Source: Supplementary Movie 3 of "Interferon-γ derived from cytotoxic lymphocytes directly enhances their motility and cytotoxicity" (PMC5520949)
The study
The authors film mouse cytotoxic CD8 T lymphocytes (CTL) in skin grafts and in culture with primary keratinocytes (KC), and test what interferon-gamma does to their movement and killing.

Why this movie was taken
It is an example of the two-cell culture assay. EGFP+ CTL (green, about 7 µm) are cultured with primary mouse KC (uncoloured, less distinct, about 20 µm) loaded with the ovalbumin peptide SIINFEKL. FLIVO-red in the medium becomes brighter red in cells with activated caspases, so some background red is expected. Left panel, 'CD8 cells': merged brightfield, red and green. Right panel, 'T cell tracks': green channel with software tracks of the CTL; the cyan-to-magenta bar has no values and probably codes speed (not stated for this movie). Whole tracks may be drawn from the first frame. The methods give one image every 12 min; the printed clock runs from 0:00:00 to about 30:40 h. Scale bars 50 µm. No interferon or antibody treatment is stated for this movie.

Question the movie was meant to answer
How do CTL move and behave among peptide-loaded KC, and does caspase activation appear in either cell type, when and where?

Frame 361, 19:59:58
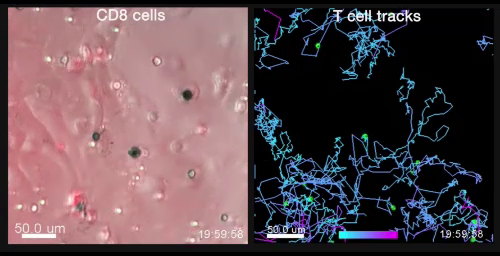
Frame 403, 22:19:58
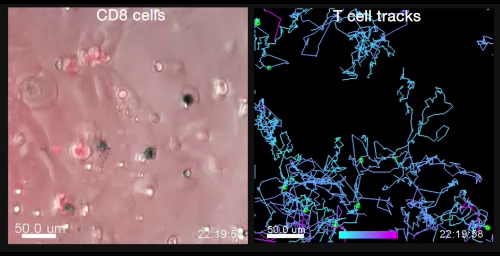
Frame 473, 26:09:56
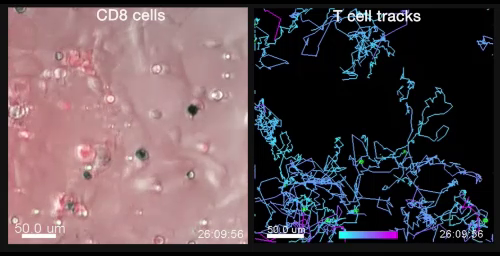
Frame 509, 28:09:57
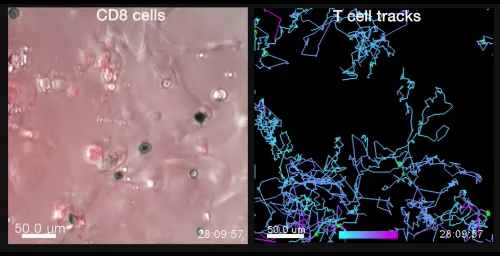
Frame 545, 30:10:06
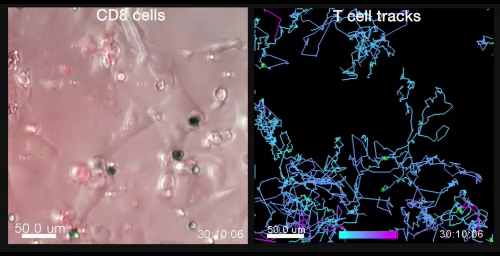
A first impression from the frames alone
New KC deaths arise next to bodies that are already FLIVO-positive. The 19:10 collapse adjoins a weakly FLIVO-positive clump. The 25:10 and 27:10 events adjoin the upper-left FLIVO-positive clump, and the 30:10 balloons lie against a small FLIVO-positive body visible for many hours. The 21:30 KC has a small FLIVO-positive body within a few tens of micrometres. Death may spread locally through leaked contents, soluble FasL or TNF, bystander peptide transfer, or mechanical unloading. Alternatively, living KC may simply carry or adhere to old debris. The adjacency is seen; spreading is inference.

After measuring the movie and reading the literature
Skin-cell collapses no closer to red bodies
In one film of killer T cells with skin cells, eight skin-cell collapses lay no closer to already-dead red bodies than random points, although they tended to follow one another nearby, so spreading death is neither shown nor fully excluded.

The tests that could decide this cannot be run: there is no control film and no second field, and my null is random points, not surviving keratinocytes (KC). One test also went against my first reading, that the deaths are independent. Collapses cluster with one another: six pairs within 100 um and 3 h against 2.75 expected, P = 0.014, or about 0.06 after allowing for four settings; the others gave P = 0.06-0.38.

The first reader's claim was different: that new deaths arise next to bodies already red with the caspase dye. In this one field I marked eight collapses or roundings, three not in the list. They are real, sudden changes with field drift under 0.4 pixel per step. Four of eight lay within 35 um of red beforehand, where chance gives 2.7 (threshold 10). Across five thresholds, P is 0.11-0.62 before collapse and 0.06-0.52 after. The reader's own five, chosen for adjacency, reach 0.05-0.26. Most trends lean toward closeness, none passes 0.05. Planting all eight within 35 um was always detected; planting only half was detected 53% of the time. Strong contact-range spread is therefore unlikely; a mixed effect is not excluded.

Individual cases differ. At 19:10 the cell contracts onto a pink clump. At 21:30 a green T cell sits 6 um from the dying KC, a better suspect than the red body 32 um away. At 25:10 the tight contact follows retraction. At 27:10 debris lies 43-72 um from red. At 30:10 the supposed red body is within noise. At 30:00 a faint pink body is 19 um away, but only at the lowest threshold.

I favour (60%) separate late deaths and detachments among accumulating debris, which fits contact killing after about 21 h in this assay (PMC4011687). Causes were not tested: only one of eight events shows a T cell within 20 um in its last hours, after correcting a 35 um panel misalignment. Mechanical coupling between neighbouring KC, or a shared weak patch, rises to 25% because of the pair test. Chemical spread from red bodies stays near 7%.

All seven figures and the supplement were viewed; none plots where deaths occur. The authors report almost no caspase-positive KC without effector contact. TNF-driven spread of apoptosis is known elsewhere. What remains is a null distance test and an uncorrected clustering hint, for one field.

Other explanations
1. Collapses trigger or pull down neighbours mechanically, or share a local weak patch of sheet: about 25%. For: 6 close pairs against 2.75 expected, P = 0.014 uncorrected; tissue shifts visibly at 458, 491, 545. Against: four settings tried, others P = 0.06-0.38; tile-jump counts at events are not unique, early frames reach 51; hand marking; late deaths in a small crop.

2. Chemical spread from red bodies (FasL, TNF, leaked contents, peptide): about 7%. For: 19:10, 21:30, 24:30 and 25:10 lie 18-32 um from red at threshold 10. Against: no significant excess at any threshold; other 4 of 8 at 37-170 um; control wells show low death, though these do not test spread from dying KC.

3. Red bodies are CTL that died on the KC they attacked: about 8% as the main account, but may coexist with the best explanation. For: legend says small red cells are apoptotic T cells; KC and CTL often both die. Untested: no red body was traced back to green.

4. Direct CTL killing at 21:30 only (1 of 8): about 75% for that event, docked CTL 6 um away.

5. Drift, duplicate or spliced frames: under 3%.

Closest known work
Nearest: PMC4011687 (opened by passages), same laboratory and assay: contact killing after about 21 h, KC and CTL often both dying, 5-7% baseline KC death, minimal bystander killing. Differs: no death-to-debris distance test in the passages read. What is left as new here is only a null distance test in one field and an unconfirmed collapse-to-collapse clustering hint.
PMC5814191 (opened by passages): same assay with E7 KC; TNF, Fas/FasL and caspase-independent killing; no spread analysis in passages read.
PMC3779319 (opened by passages): apoptosis-induced apoptosis through TNF in fly wing disc and mouse hair follicle. Same idea; there tested by perturbation, here no evidence.
PMC11308913 (search result only): ERK waves around apoptotic epithelial cells; different response, useful method.
PMC8410835 (search result only): additive sublethal CTL hits, a route to delayed death.

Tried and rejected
Automatic collapse detection by texture gain: dominated by CTL and dark bodies. First CTL-proximity test: panels misaligned by about 24 px (35 um) in x, so discarded and repeated after registration; early-frame registration is poor, no event falls there. Tile-jump mechanical test: not specific. Incomplete text masking in checks, fixed in checks. Earlier reading of 30:10 and 30:00 as simply far from red: depends on threshold (51 and 19 um at threshold 8). The claim in my first version that non-red debris was followed for hours at 27:10 rested on 1 h; extended to 3.3 h in edge boxes, still weak. Movies 1 and 2 as controls: wrong assay. Not done: hand-marking surviving KC as the null; tracing red bodies back to green CTL.

